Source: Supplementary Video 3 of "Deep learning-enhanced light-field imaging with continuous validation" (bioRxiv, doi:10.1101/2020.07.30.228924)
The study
The authors combine a light-field microscope, which captures a volume in one camera frame, with a light-sheet microscope (SPIM) that records single planes. A neural network (HyLFM-Net) computes volumes from the light-field images.

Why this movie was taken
To compare methods on a fast-moving sample, the beating heart of an anaesthetised medaka (Oryzias latipes) hatchling. Heart muscle cell nuclei carry two labels: myl7::H2A-mCherry (seen by SPIM) and myl7::H2B-eGFP (seen by the light field). Columns: SPIM (reference), HyLFM-Net and LFD (conventional iterative light-field deconvolution). Rows: single planes at z = -40, -20, 0, 20 and 40 µm. Colours appear to show intensity (dark blue low, yellow-white high), not different markers. Printed clock: 0 to 4980 ms. Acquisition was 100 Hz if Video 3, 56 Hz if Video 2. Whether the rows were recorded in the same beats is not stated. Scale bar 30 µm; x points left, y down.

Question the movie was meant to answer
How do the planes computed from light-field images compare with the SPIM planes at different depths as the heart beats?

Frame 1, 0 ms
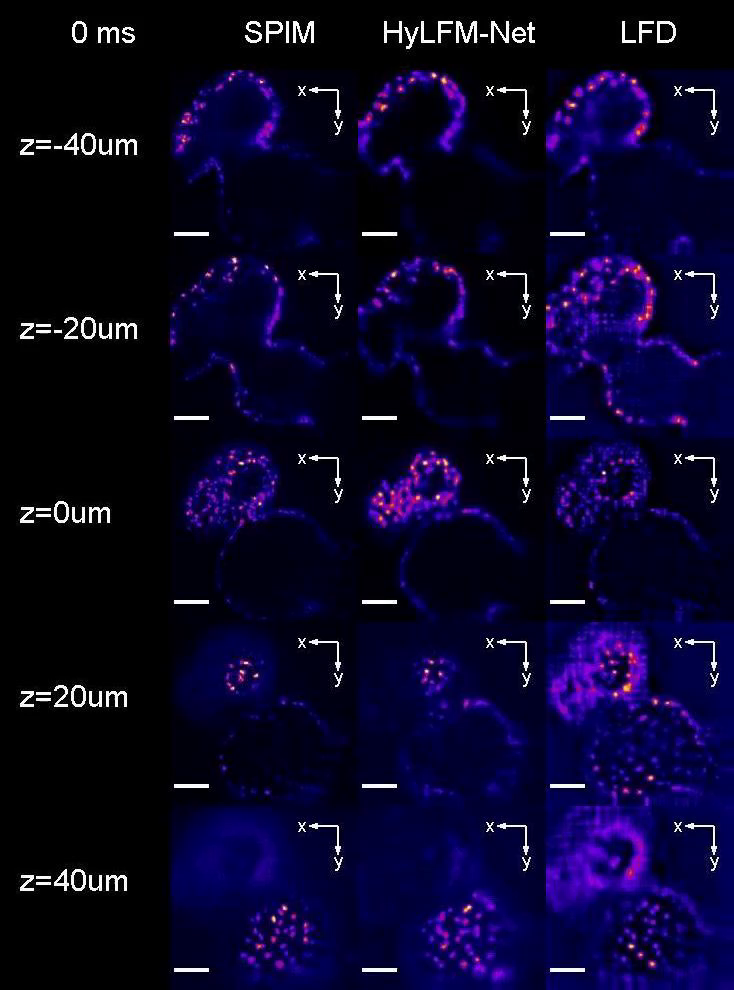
This is the two-chambered heart of a medaka hatchling, seen only through its cardiomyocyte nuclei, because myl7 drives both histone labels in heart muscle; blood, endocardium and valves are invisible. The chamber with crowded nuclei and a thicker wall is probably the ventricle, and the large, thin-walled one with widely spaced nuclei the atrium. At z = -40 and -20 µm their walls bend toward each other around a gap, probably the atrioventricular canal. In fish hearts, pacemaker cells near the venous inflow trigger the atrium, conduction slows at the canal, and the ventricle then contracts, so the chambers fill and empty in alternation. The movie tests whether computed volumes can follow nuclei carried by that motion at each depth.

Now the atrium looks well filled: its wall is a broad, smooth arc one nucleus thick at z = 0, and at z = 40 µm the plane grazes its surface, showing spread nuclei face-on. The ventricle has an open lumen at -40 and -20 µm, narrows at 0 and ends in a small cap of nuclei at 20 µm. The LFD haze there at 20 and 40 µm is probably out-of-plane signal, not extra muscle, since SPIM shows little. One frame cannot fix the beat phase, especially if rows come from different beats.

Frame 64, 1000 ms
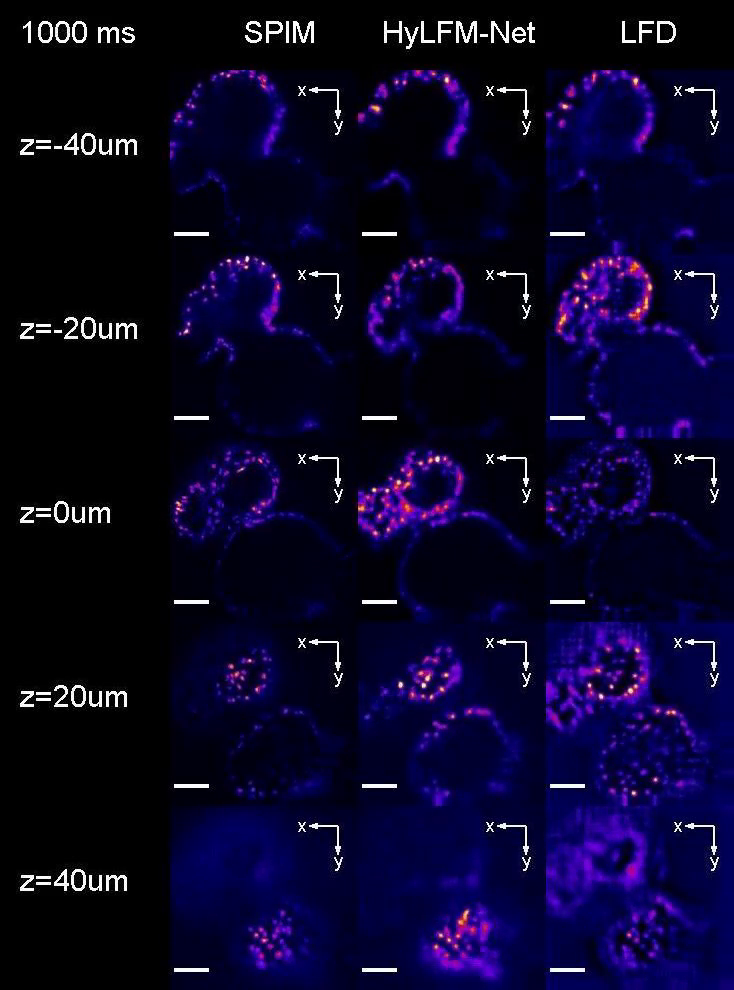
The heart has gone through at least two cycles, its chambers trading volume: at z = 0 the ventricle was narrow near 0, 400 and 900 ms and wide near 200 and 700 ms, and at 700 ms the atrium was clearly small beside it. That suggests just over two beats per second.

Now, at z = 40 µm, the atrial nuclei have drawn into a tighter cluster, probably because atrial myocytes are shortening and pulling the dome inward. At z = 20 µm the atrium is also smaller while the ventricular cap shows more nuclei over a wider area, as expected if atrial contraction pushes blood into a relaxed ventricle.

At z = -20 µm the reverse holds: the atrium is rounder and the ventricle more compact than at 0 ms. The rows therefore probably come from different beats, and my "well filled" atrium fitted z = 0 but not z = -20 µm. Both reconstructions broadly follow SPIM's phase within each row, despite LFD haze.

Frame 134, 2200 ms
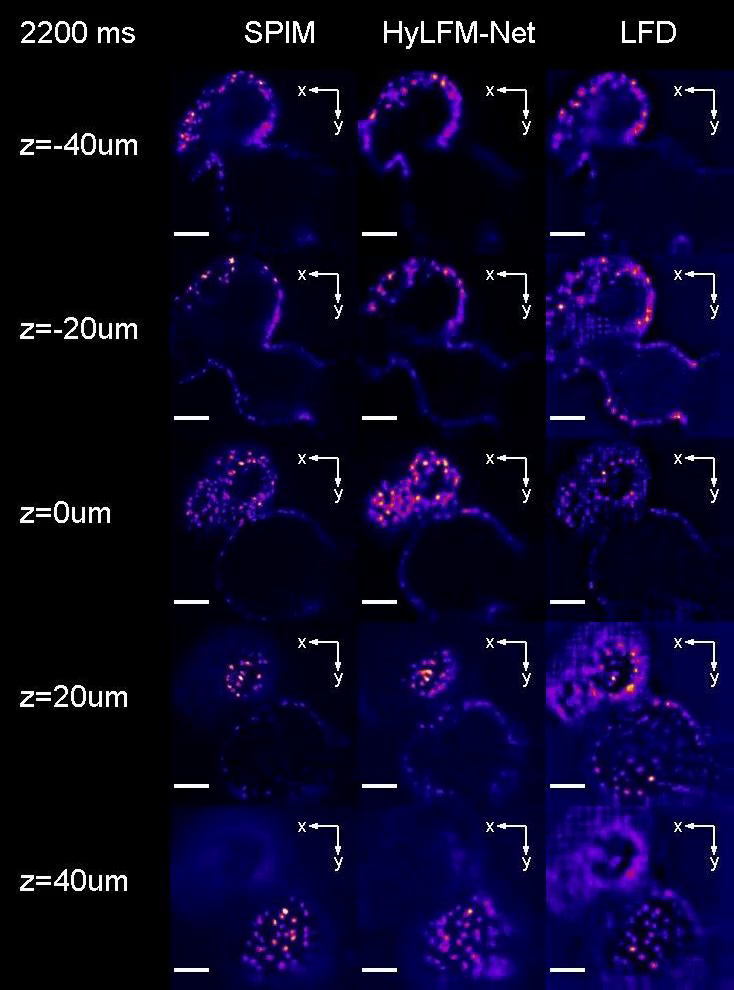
The heart keeps a steady rhythm, with atrium and ventricle exchanging volume. At z = 0 the ventricle was compact near 1400 and 1800 ms and is again now, while near 1600 and 2000 ms it was wide beside a small atrium. That supports about 2.2 beats per second.

Now, at z = 0, the ventricular nuclei crowd around a small lumen beside a full atrium, as expected late in ventricular contraction. At 40 µm the atrial nuclei have spread apart, probably as relaxed atrial myocytes stretch during filling. At 20 µm the ventricular cap is smaller than at 1000 ms but already past its minimum near 2100 ms, so it is slightly ahead of z = 0.

At z = -20 µm the phase is opposite: the atrial wall is drawn deeply inward and the ventricle is open, as at 1800 ms. Recurrence of this mismatch strengthens the case for separately timed rows.

HyLFM-Net follows both states. LFD at 20 µm fills the atrial outline with nuclei absent from SPIM, probably signal from its dome at greater z.

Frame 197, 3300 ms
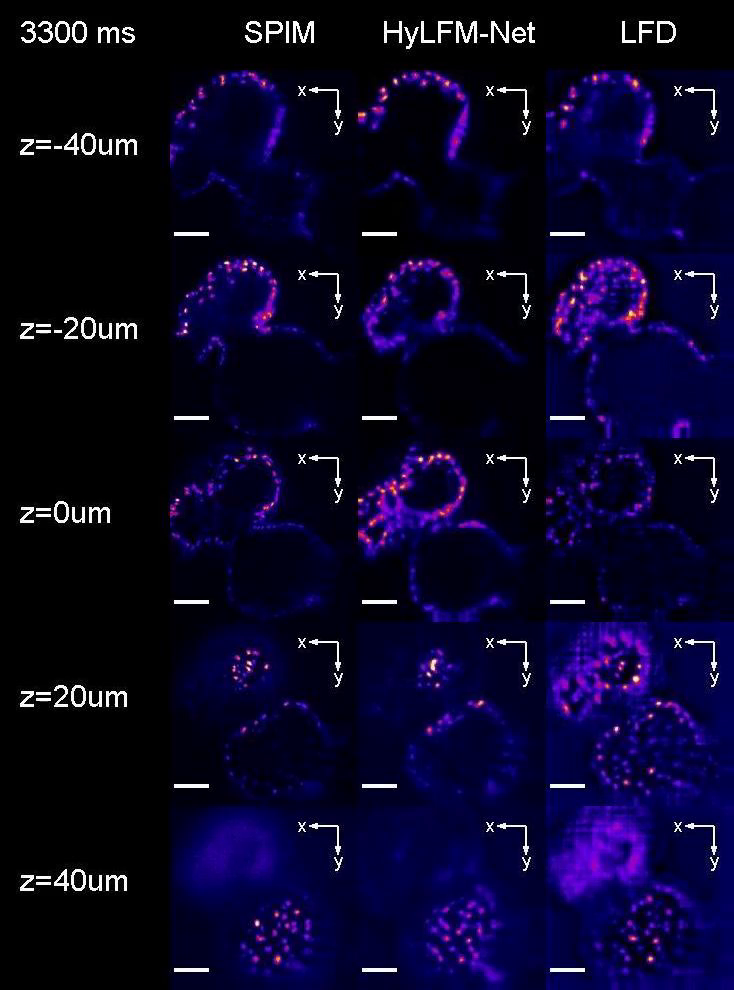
The heart keeps its rhythm: at z = 0 the ventricle was compact near 2200, 2650 and 3100 ms and wide near 2400 and 2900 ms, again about 2.2 beats per second.

Now the ventricle at z = 0 is nearly full. Its nuclei line an almost maximally wide lumen, while the atrial wall is only starting to draw in, which suggests that atrial contraction is about to add the last part of the filling. At -40 µm the ventricular wall is stretched into a thin row of nuclei and the atrial wall is already drawn well inward, probably because atrial myocytes are shortening. The -20 µm plane again shows the opposite, a round atrium beside a compact ventricle.

The 20 µm plane shows a small ventricular cap beside an atrium that is rounding out again. Near the start, the atrium at 40 µm was smallest about 140 ms after the atrium at -20 µm; that lag has now shrunk to about 90 ms. A fixed delay would not drift, so these rows probably sample separately recorded beats at slightly different rates.

HyLFM-Net follows each phase, but at -20 µm it closes the ventricle near the canal, where SPIM shows a gap.

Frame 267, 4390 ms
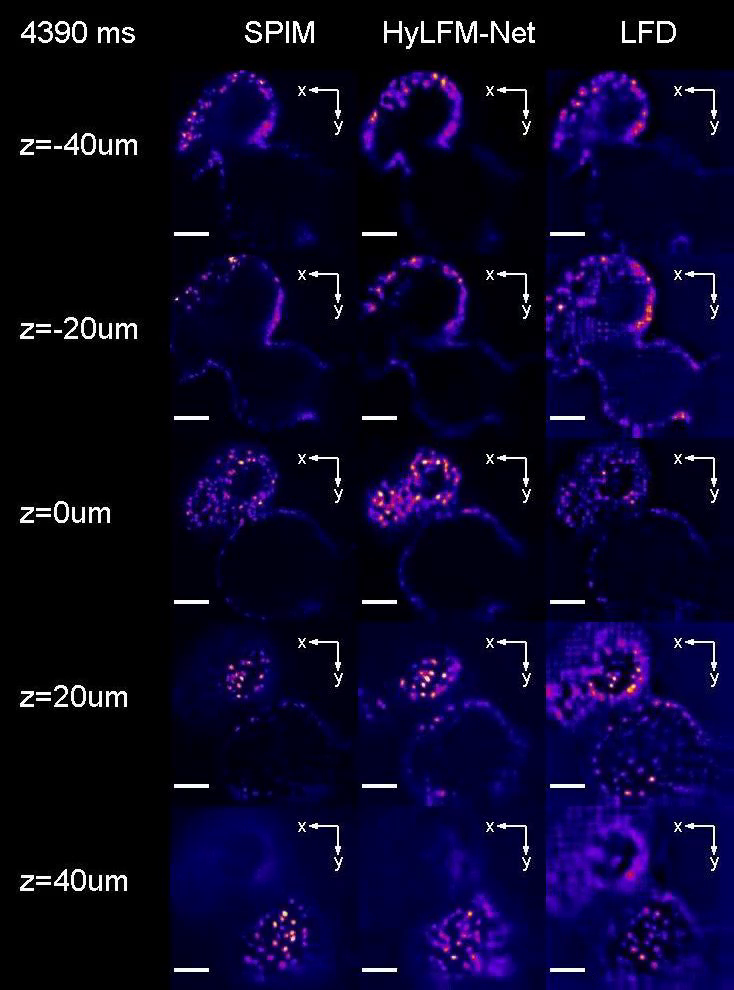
The heart runs through about two and a half more cycles at an unchanged rhythm. At z = 0 the ventricle was compact near 3500, 3990 and 4390 ms, and wide beside a smaller atrium near 3790 and 4190 ms, which still fits about 2.2 beats per second.

Now, at z = 0, the contracting ventricle has pulled its nuclei into a small ring with a packed cluster beside it. The cluster is probably wall cut nearly face-on as shortening carries it through the plane. At -40 µm the ventricle is compact too, beside a rounder atrium. Between them, at -20 µm, the ventricle is open and the atrial wall drawn inward. A contraction wave would hardly skip one layer, so this favours separately timed rows.

At 20 µm the ventricular cap has enlarged as its ventricle fills. At 40 µm the atrial dome is still broad and has barely begun to tighten, so the atrial muscle in that plane is probably just starting to shorten.

HyLFM-Net's false closure at -20 µm recurred at each compact phase (3790, 4190 ms) and is absent now.

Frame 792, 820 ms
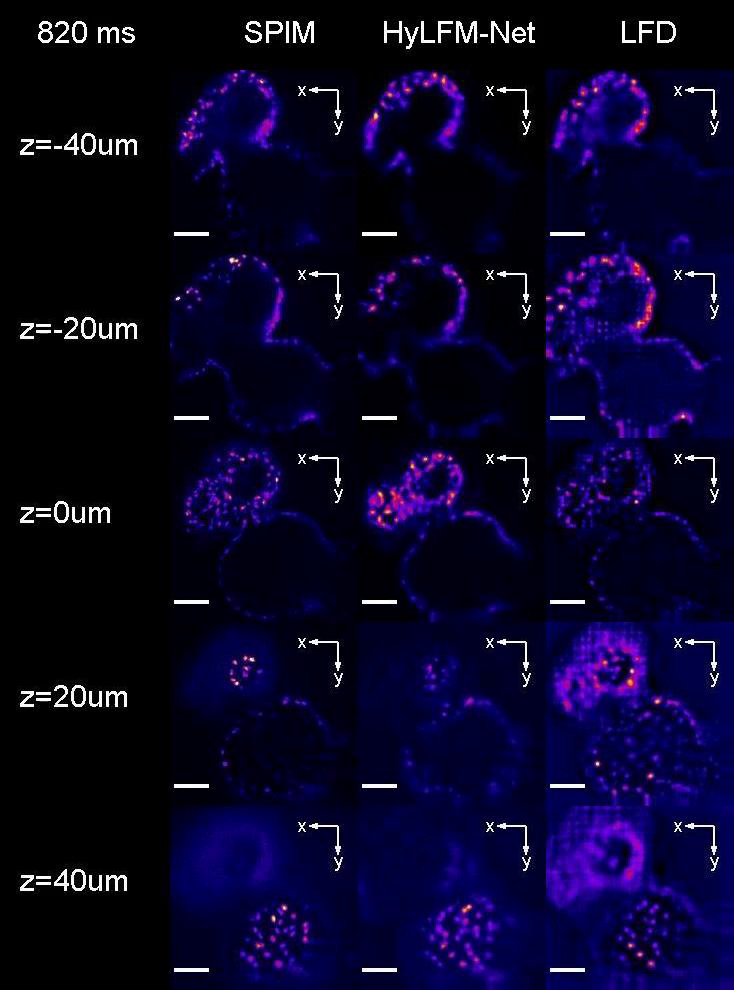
The printed clock has gone back and now reads 820 ms, so this is a slower replay of beats already covered and not later heart activity: the heart passes through the same states at the same clock times as before.

The slower view resolves the order within one beat. At z = 0 the ventricular nuclei stay crowded until about 500 ms, then move apart until about 680 ms. The atrium narrows only slightly at first, draws in sharply from about 640 ms and is smallest near 720 ms, probably a final atrial squeeze. It has re-expanded by 780-820 ms, while the ventricle has been shortening since about 700 ms and is becoming compact. Most of the ventricular widening therefore precedes the atrial squeeze.

At z = -20 µm the order is the same but shifted: the atrium is smallest near 430 ms and the ventricle compact by 540 ms.

HyLFM-Net follows this, but now renders the small ventricular cap at 20 µm much dimmer than SPIM.

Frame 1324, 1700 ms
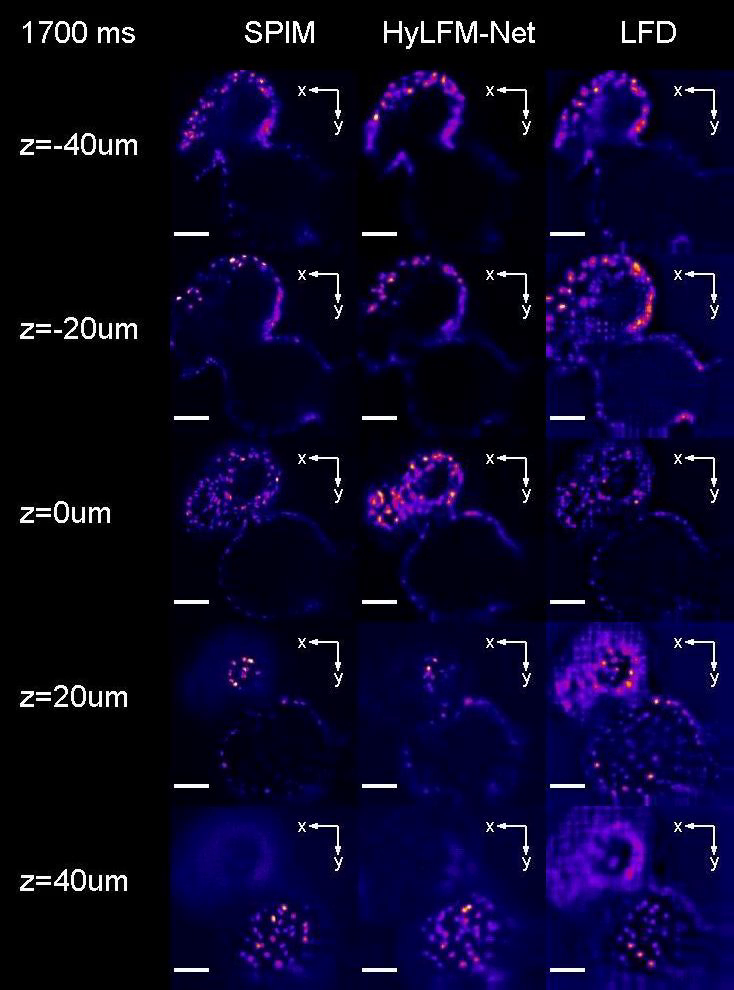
The heart has completed about two more beats and returned to almost the same state, which puts one beat near 440 ms, or about 2.3 per second. In the 40 µm SPIM plane, the atrial nuclei come back to nearly the same pattern, so the myocytes shorten and re-lengthen together without changing neighbours.

All five planes have kept their relative timing over these two beats, so any rate difference between rows, which I suggested at 3300 ms, must be small or build up slowly. In the latest beat the atrium is smallest near 1310-1360 ms at -20 µm, 1420 at 40, 1480 at 20, 1540 at -40 and 1590 at 0. That order does not follow depth and spans over half a beat, which is hard to explain by conduction through a single atrium and again favours separately timed rows.

HyLFM-Net's dim ventricular cap at 20 µm depends on phase: it was bright near 1420-1480 ms and fades as the cap shrinks.

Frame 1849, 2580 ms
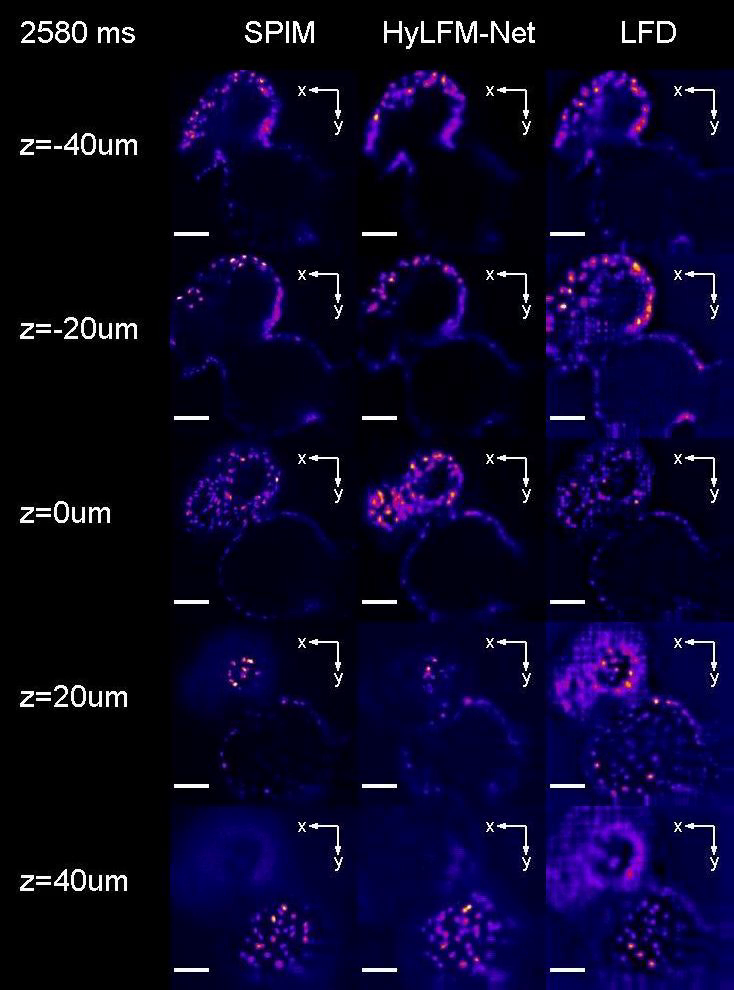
The heart has completed about two more beats and returned to nearly the same state at every depth, so the rhythm is very steady and the muscle shows no sign of tiring or dilating. At z = 0 the atrium is again sharply drawn in near 2470-2480 ms, has largely rounded out by 2540, and the ventricle is compact now. Because the atrium relaxes as the ventricle shortens, its refilling probably overlaps ventricular ejection.

The planes keep their order: the atrium is smallest near 2200 ms at -20 µm, 2290 at 40, 2370 at 20, 2440 at -40 and 2480 at 0. Each interval over two beats is close to 880 ms, but the offsets creep: the 40 µm plane trailed -20 µm by about 140 ms near the start of the replay and now by about 90. Slow drift between rows, as I proposed at 3300 ms, therefore fits better than a fixed delay, and means beats of slightly different length. The nuclei also never return to exactly the same positions from one beat to the next, so these are successive real beats and not one beat shown again.

HyLFM-Net's dim 20 µm cap returns at the same phase, so this error depends on heart shape and is not random.

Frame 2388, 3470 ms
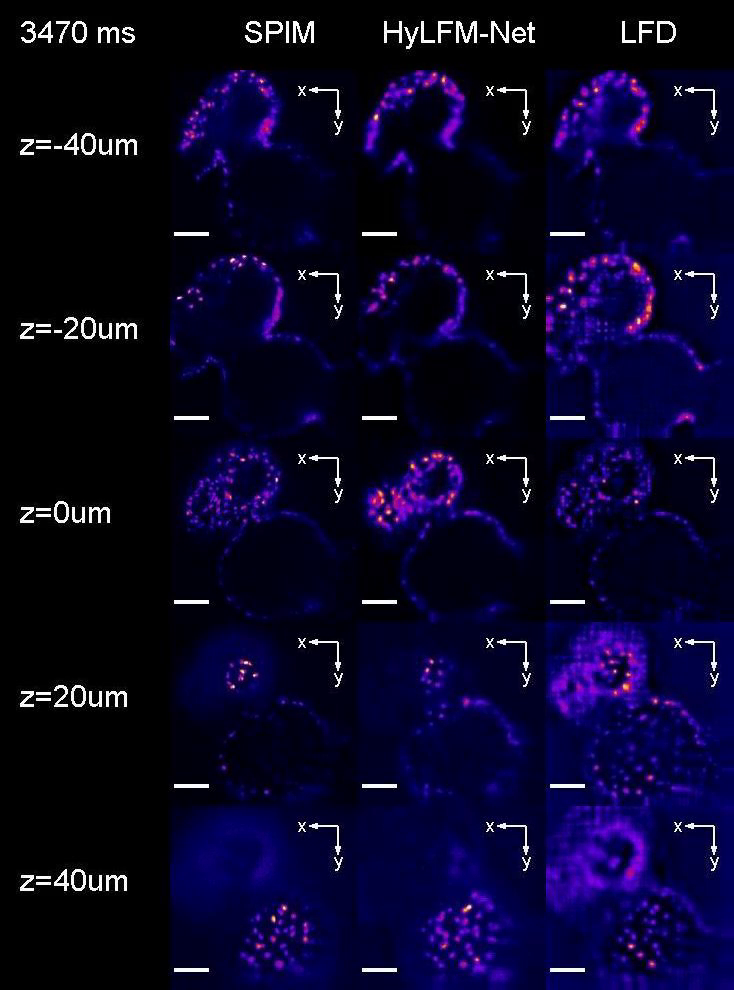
The heart has completed two more beats at the same rate and is back in the same state, with ventricular nuclei crowding together beside a well-filled atrium at z = 0. No visible change in rhythm, chamber size or nuclear arrangement has appeared.

The latest beat gives the timing of the ventricular cycle. At z = 0 the ventricle keeps shortening slightly past the present phase. It was smallest near 3090 ms, stayed compact for roughly 100 ms, and its nuclei then spread over a little under 200 ms. Emptying, from the wide state near 3330-3360 ms, takes about 160 ms. Ejection and filling movements thus last about equally long, separated by a short compact pause, when the muscle is probably relaxing before the ventricle reopens; the valves are not visible, so their state at this point is unknown.

Four planes recur almost exactly, but the 20 µm cap differs slightly in all three columns. That small slip again favours separately timed rows. HyLFM-Net's cap there is again dim at this phase, after being bright near 3190-3300 ms.

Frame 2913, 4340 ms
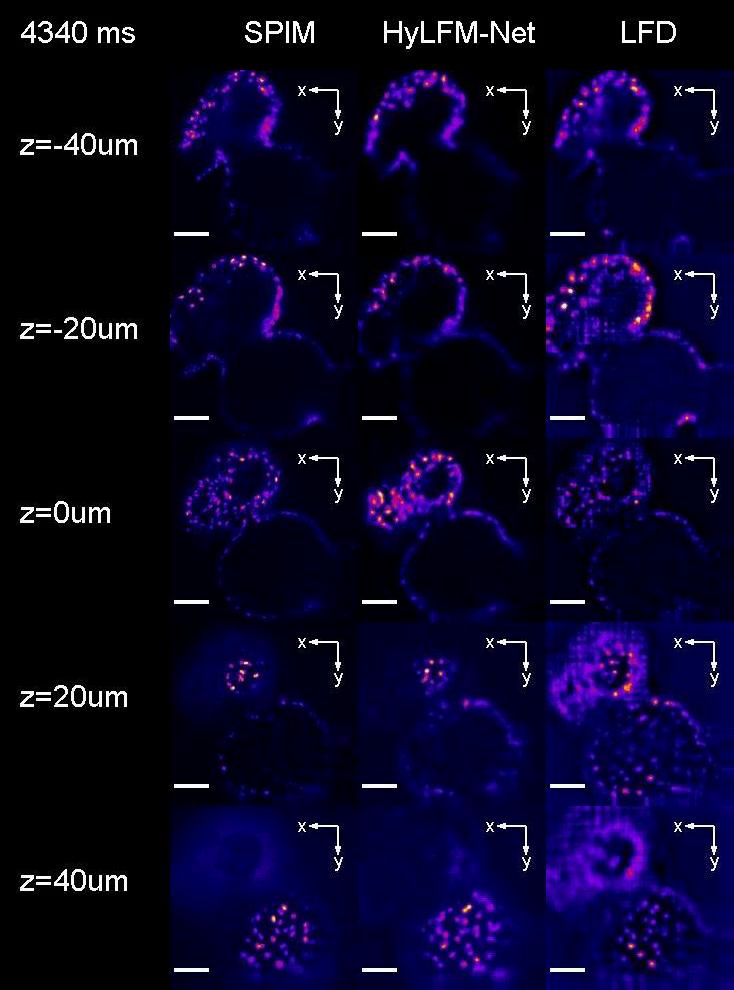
The heart has completed about two more beats and returned to nearly the same state, with a compact ventricle beside a well-filled atrium at z = 0. Atrial minima fall about 1750-1780 ms after those near 2200-2480 ms, in the same order across planes, so four beats still average about 440 ms with no visible change in chamber size or nuclear arrangement. The interval is slightly longer at -20 and -40 µm than at 40, as expected if each row follows its own beats.

In the latest cycle, the ventricular nuclei at z = 0 stay crowded until about 4040 ms and then spread, mostly before about 4160, while the atrium narrows only slightly; the atrial wall is sharply drawn in near 4170-4230. At -20 µm the ventricle also reopens, near 4290, beside a round atrium. Filling therefore probably starts with ventricular relaxation and recoil and ends with atrial contraction, although single planes cannot exclude wall sliding through them.

The 20 µm HyLFM-Net cap, dim near 4230-4290, is just beginning to brighten. Its dimness at 3470 ms was therefore tied to this row's own beat phase, which has slipped slightly relative to z = 0.

